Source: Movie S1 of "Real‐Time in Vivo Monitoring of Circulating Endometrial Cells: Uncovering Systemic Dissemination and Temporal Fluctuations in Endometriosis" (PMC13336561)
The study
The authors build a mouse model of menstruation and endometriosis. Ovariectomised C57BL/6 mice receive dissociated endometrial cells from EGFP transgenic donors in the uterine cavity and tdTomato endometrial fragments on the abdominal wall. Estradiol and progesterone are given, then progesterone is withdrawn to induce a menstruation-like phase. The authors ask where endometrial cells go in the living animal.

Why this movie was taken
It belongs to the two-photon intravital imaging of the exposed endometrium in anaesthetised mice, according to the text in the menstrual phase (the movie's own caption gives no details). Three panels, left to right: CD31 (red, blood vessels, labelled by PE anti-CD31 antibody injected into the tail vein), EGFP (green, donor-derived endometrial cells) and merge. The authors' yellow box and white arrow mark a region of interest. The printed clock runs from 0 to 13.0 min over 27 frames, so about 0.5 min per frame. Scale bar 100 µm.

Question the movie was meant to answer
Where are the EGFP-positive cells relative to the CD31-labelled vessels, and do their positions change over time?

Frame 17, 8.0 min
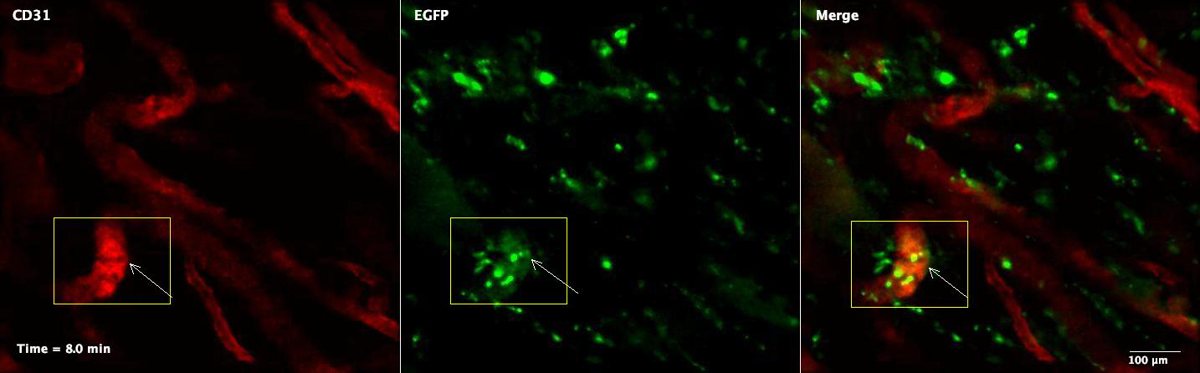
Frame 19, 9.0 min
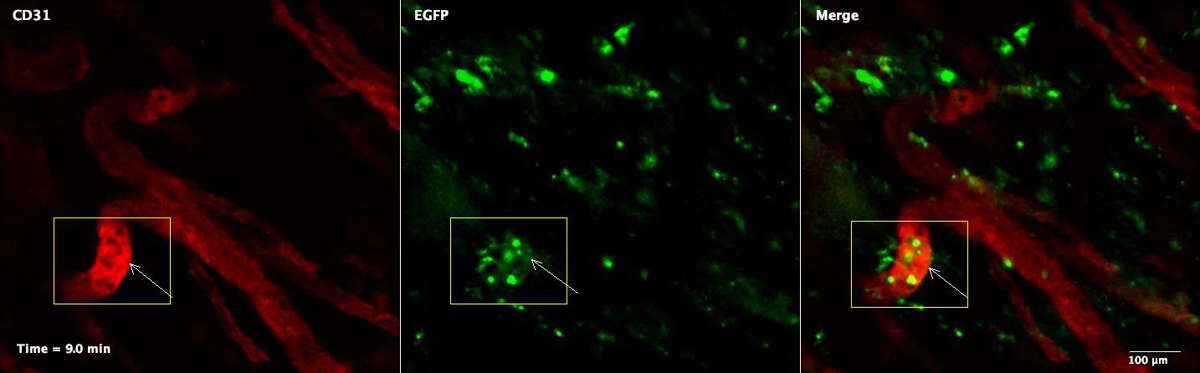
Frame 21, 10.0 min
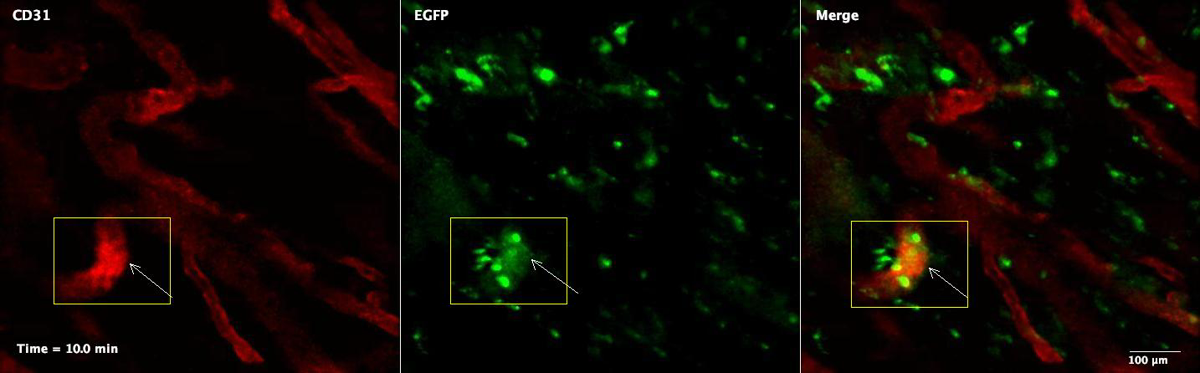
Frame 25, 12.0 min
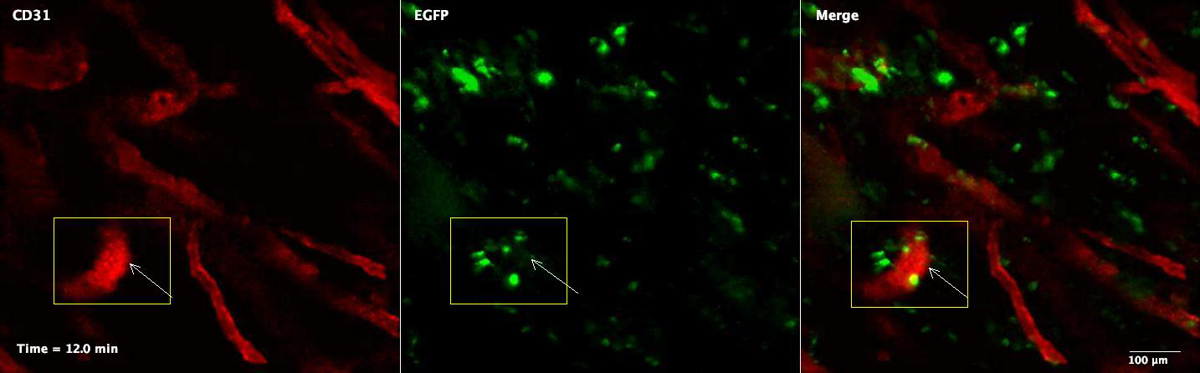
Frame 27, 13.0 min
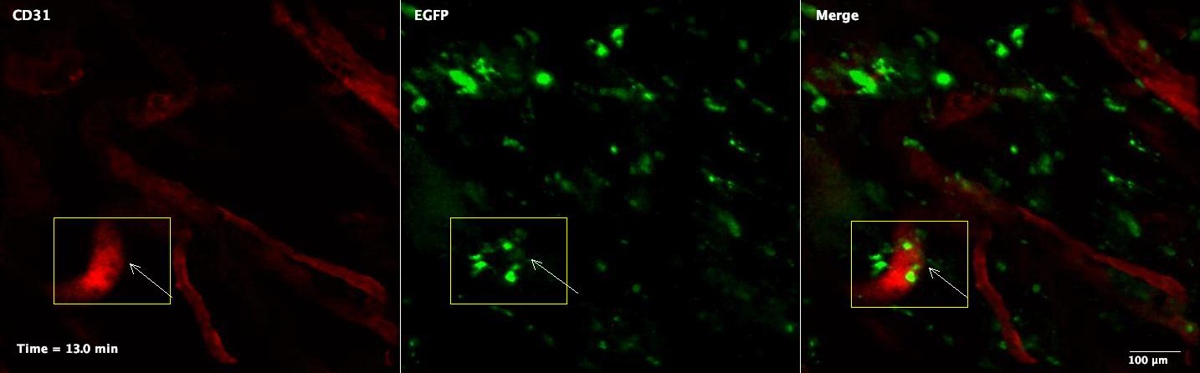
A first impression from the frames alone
One donor EGFP cell travels along the vessel wall at leukocyte-like speed while its neighbours go elsewhere. A cell-sized EGFP body follows the inner curve for nearly 80 µm in 4 min, in steps of at most about 17 µm per half minute, then stops. The lower body drifts the other way, the granular bodies outside hold still, and static EGFP bodies elsewhere shift only about 6 µm (seen). About 20 µm/min is fast for stromal or epithelial crawling but near the pace of patrolling monocytes (established knowledge). The traveller may be a donor leukocyte carried over in the dissociated endometrium, or a host phagocyte loaded with EGFP debris (inference). Either would change what 'EGFP-positive cell in a vessel' means for spread of endometrial cells. A loosely attached endometrial cell in near-stagnant blood would look similar, and a body could be swapped between frames.

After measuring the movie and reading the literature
Green cells creep unevenly along one endometrial vessel
In one blood vessel of a living mouse uterus, three green donor-labelled bodies moved up along a bend at about 20 µm per minute, mostly not in step with each other, while a fourth stayed put; whether they crawled or were nudged by sluggish blood, and what cells they are, was not tested.

Three things this finding needs could not be tested: what the green bodies are, whether blood was flowing, and their depth. The movie has no leukocyte or endometrial marker, no flow tracer and no z data. A fourth test, for reversal of direction, did not hold up.

What is seen is a bent limb of one endometrial vessel with green donor-labelled bodies in and beside it. The first reader's track is real. The body nets about 79 µm over frames 17 to 25, its largest step is 16.8 µm, and it averages about 20 µm/min. A stationary granule beside the vessel moves under 3 µm, and subtracting it leaves 81 µm. Assignment keeps the body in 10 of 10 steps, and randomly placed bodies never gave such a track.

The 'one cell' framing is wrong. Of four bodies tracked from frame 17, three moved up (one with a doubtful 35 µm link) and one stayed within 7 µm. The stationary one gives the jitter: up to 9.8 µm per step. Against that, the traveller and the second mover were out of step in 6 of their 10 shared steps, both moved in one and neither in three; their speeds are not positively correlated. One uniform flow would not do that to free bodies.

Several results go against crawling. The second and third movers moved together (r 0.80, only five steps). All three went the same way. An earlier body seemed to go the other way, but its decisive link is ambiguous, so I withdraw reversal. Sluggish, fluctuating blood with intermittent sticking therefore remains a serious rival, and it is closest to the paper's one sentence, that the cells move slowly with the bloodstream. Early bodies lie on dark spots in the red channel, which fits a place inside the lumen, but many late ones do not, and the traveller rides the edge.

Cell type is inference only. Patrolling monocytes crawl at 9-17 µm/min in venules and 36 in carotid, so the speed is compatible. The donor suspension was digested and filtered with no leukocyte depletion described, and donor endometrial macrophages survive transfer in another model. Against this, disseminated donor cells in a DsRed model were CD45-negative, and the source paper reports mostly Pan-CK-positive cells in lung.

The picture of Fig. 3E, which shows this experiment, could not be opened; only its legend was read. The supplement has nothing on this movie.

Intravascular crawling is well known. What is left as new is uneven, body-by-body movement of EGFP-labelled bodies in one endometrial vessel of one movie. Its value is a caution: EGFP beside or in a vessel does not by itself identify a circulating endometrial cell. CD45 and F4/80 labelling with fast z-stacks and a flow tracer would decide.

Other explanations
1. Loosely held endometrial cells nudged by sluggish, fluctuating blood (35%). For: the paper's own reading; common upward direction; U-V co-movement. Against: T and U out of step in 6 of 10 steps, L fixed; local eddies or intermittent adhesion could still explain that. Flow not measurable.
2. Different cells entering focus in turn (10%). For: an oblique vessel appears late and the broad vessel fades, so focus or tissue shape changes; V fades out. Against: T stays bright, L and granules stay, T's links are nearly unique. No z data, so not excluded.
3. Tissue drift or wall deformation (5%). Against: granule-subtracted net 81 µm.
4. Position just outside the lumen (perivascular phagocyte or stroma), not exclusive with the above. For: T rides the lumen edge and many late positions are not dark in red. Against: early bodies lie on red minima.
5. Bleed-through: explains the green haze of frames 1-4, not compact bright bodies. Host autofluorescent phagocytes were not tested, as no EGFP-free control movie exists.

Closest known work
Nearest for the behaviour: PMC5742122 (opened in passages) and PMC8485030 (opened in passages): patrolling monocytes crawl with or against flow at 9-17 µm/min in venules and 36 in carotid. Same speed range; differs in vessel bed and in having labelled host monocytes. Nearest for the system: PMC13336561 (source, opened): same movie, slow movement with blood, no tracks. PMC8017702 (opened in passages): donor endometrial macrophages (Csf1r-eGFP) form 16% of lesion macrophages two weeks after transfer; shows leukocyte carry-over is possible, in peritoneal lesions, no vessel imaging. PMC6481344 (opened in passages): DsRed donor cells in lung, liver and brain were CD45-negative, against the leukocyte idea. PMC6695832 (search for CD45/leukocyte gave no match) and PMC3413732 (abstract only): context. What is left as new: the uneven, body-by-body movement of EGFP donor-labelled bodies along one endometrial vessel, in one movie.

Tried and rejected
Tested: drift (granule subtraction), identity swap (assignment, random-body simulation), focus sequence (brightness), bleed-through (red under bodies), shared motion (step correlations). Withdrawn after checking: the claim of opposed, bidirectional movement, because body A's link at 9->10 is ambiguous. Discarded: spot573 drift window (exact zeros, probably the fixed arrow). A count of dark red holes without green, meant to find unlabelled host cells, gave 0-4 per frame, too few to conclude. Not runnable: cell identity, flow, depth, a second movie or mouse. Fig. 3E picture not available.

